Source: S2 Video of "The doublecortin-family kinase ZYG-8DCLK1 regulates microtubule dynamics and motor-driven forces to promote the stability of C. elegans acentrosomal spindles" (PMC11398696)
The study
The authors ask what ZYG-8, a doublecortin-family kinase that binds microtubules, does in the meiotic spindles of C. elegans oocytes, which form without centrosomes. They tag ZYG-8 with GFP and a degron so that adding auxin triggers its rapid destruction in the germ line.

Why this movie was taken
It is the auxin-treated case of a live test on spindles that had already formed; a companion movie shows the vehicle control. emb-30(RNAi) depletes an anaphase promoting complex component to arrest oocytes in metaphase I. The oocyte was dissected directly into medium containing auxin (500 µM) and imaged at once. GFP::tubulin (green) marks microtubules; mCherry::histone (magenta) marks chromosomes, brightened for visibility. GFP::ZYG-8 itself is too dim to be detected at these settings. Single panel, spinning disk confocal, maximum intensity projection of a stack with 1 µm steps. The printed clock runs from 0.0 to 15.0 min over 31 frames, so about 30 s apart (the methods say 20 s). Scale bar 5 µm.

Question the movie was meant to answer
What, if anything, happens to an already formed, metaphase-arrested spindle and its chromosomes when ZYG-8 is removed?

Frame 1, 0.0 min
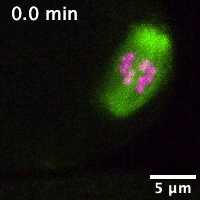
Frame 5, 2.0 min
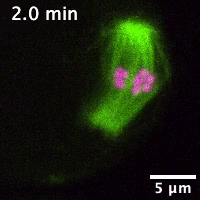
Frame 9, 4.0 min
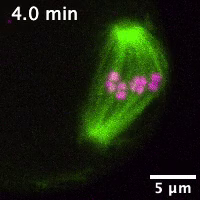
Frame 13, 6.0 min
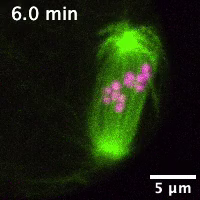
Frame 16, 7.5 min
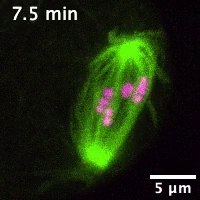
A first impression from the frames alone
A cortical microtubule strand precedes the pole, joins it, and the pole then travels along the edge: pulling may add to elongation. Seen: a faint tubulin patch lies by the oocyte edge in the first frames. It extends into a strand by about 3-4.5 min while still separate from the spindle, so it did not obviously grow out of the pole. It appears continuous with the dimmer pole from about 5.5-7.5 min. From 11.5 to 15 min the dimmer pole moves roughly 2 µm along the edge toward the strand, while the brighter pole moves less than about 1 µm in the field, and the spindle axis turns the same way. Inference: the notes treat lengthening as internal sliding or growth, but a pole-cortex tether under tension would also give displacement mainly at one pole, directed along the strand. Established: these acentrosomal metaphase spindles are normally thought to set length largely by internal forces, with dynein acting at the cortex later. Whole-oocyte drift could bias the per-pole motion but not the change in spacing.

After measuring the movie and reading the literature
Edge microtubule strand meets a lengthening spindle pole
In one worm egg cell losing the protein ZYG-8, a microtubule strand forms along the cell edge before the nearby spindle pole reaches it; about half of the spindle's lengthening happens before they touch, and the movie cannot tell whether the strand pulls afterwards.

What could not be tested comes first. Nobody cut this strand or removed a cortical motor, and from 11 min the cell edge under the lower pole is outside the picture. The late phase behind the pulling idea therefore cannot be settled here.

The observation is real in this one spindle. A tubulin patch lies by the oocyte edge when imaging starts, lengthens to about 7 µm by 3-4.5 min, and is separated from the spindle by 8.2 µm falling to 1.7 µm until 5.5 min. Contact appears at 6 min. It did not visibly grow from the pole. At 11.5-15 min the lower pole moves 2.3 µm and the upper 0.6 µm, and the axis turns 6°. After approximate correction for edge drift both move outward, 1.7 and 0.8 µm.

Pulling is not the whole cause. Spacing rises by 3.9 µm before contact, including the fastest burst (1.29 µm/min), and by 3.9 µm after it. The mean rate is lower after contact, and growth nearly stops at 8.5-11.5 min with the strand joined. Yet half of the gain does follow contact and the late motion is uneven, so a contribution stays open. Direction does not help: strand and edge run together. From 6 to 10.5 min the pole stays 3.0-3.9 µm from the edge and moves at 39° then 27°, beside an edge sloping 22-30°. That roughly fits sliding along a wall, with the first angle a poor match.

The two vehicle bipolar movies show no such strand (0 of 2). Of two auxin bipolar movies, S2 shows it and S4 shows a partial likeness late, when its length changes little. Faint fibres outside a spindle also occur in a minus-auxin fixed image, so a ZYG-8 link is not shown.

The paper reports elongation in 10 of 10 videos and explains it by internal outward force and stable microtubules. It does not discuss the strand in the passages searched, and Fig 3A ends at 11 min. Edge microtubules are known in these oocytes and rise on loss of KLP-7 or ZYG-9. What is left as new is one sighting of an edge strand meeting a metaphase pole.

Verdict: strand, order of events and uneven late motion are seen. Internal elongation with edge sliding is preferred (about 65%, inferred). A late pull is untested (about 20%; about 15% as the new case). Scoring the authors' ten videos would be the quickest check.

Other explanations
1. Tether pulls and adds length after contact, about 20%. For: joined from 6 min; half of the gain follows; late 2:1 motion toward the strand; strand straight at 12-15 min. Against: joined pause at 8.5-11.5 min; mean rate is lower after contact (0.43 versus 0.71 µm/min); strand and edge run the same way, so direction does not discriminate. Strand shortening cannot be measured, as it leaves the frame.
2. Strand steers the pole without adding length: possible alongside either account, untested. For: late 6° turn. Against: the axis was turning the same way from 6 to 10 min (9° to 22°), and control S1 turns with no strand.
3. Whole-cell drift or bulging: real (about 0.6 µm at 11.5-15 min) but cannot change spacing.
4. Strand grew out of the pole: not seen in projection up to 5.5 min (gap 1.7 µm or more); sub-threshold fibres not excluded.
5. Strand belongs to the neighbouring cell visible at 0-1.5 min: unlikely, as it stays inside this oocyte's edge after that cell leaves.

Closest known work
Nearest: PMC10569601 (passages opened): sub-cortical microtubules normally line the oocyte, and reducing KLP-7 or ZYG-9 raises spindle and cortical levels. Same: edge microtubules. Differs: studies membrane stiffness and other regulators. Left as new: one edge strand seen to precede and meet a metaphase pole during ZYG-8 loss.
PMC11288632 (passages opened): cortical microtubules in meiotic embryos rise on katanin or kinesin-13 loss; with ATX-2 and KLP-7 both depleted, a spindle bundle captures sperm DNA. Differs: no edge strand meeting a pole in those passages.
PMC8963883 (passages opened): acute dynein loss splays poles; the source paper adds that it elongates spindles, so net dynein acts inward. Does not test a tether.
PMC9757581 (passages opened): acute ZYG-9 loss shortens oocyte spindles.
PMC2924899 (abstract only): cortical pulling on centrosomal mitotic spindles.

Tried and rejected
The unrolled edge kymograph failed because the spindle entered the band; strand segmentation replaced it. The edge-sliding test failed for lack of visible edge from 11 min. The a check ray distances after about 11 min (4-6 µm) are artefacts of the missing edge and were discarded. A fine-fibre score rose in S2 (3.4 to a noisy peak of 10.5, back to 4.1) and S4 (1.3 to 6.2) and fell in S1 (4.8 to 2.1), but display scaling differs, so it is only suggestive. S4 extent is confounded by tumbling (range 6.1-9.3 µm). Drift correction is approximate early and after 10 min.

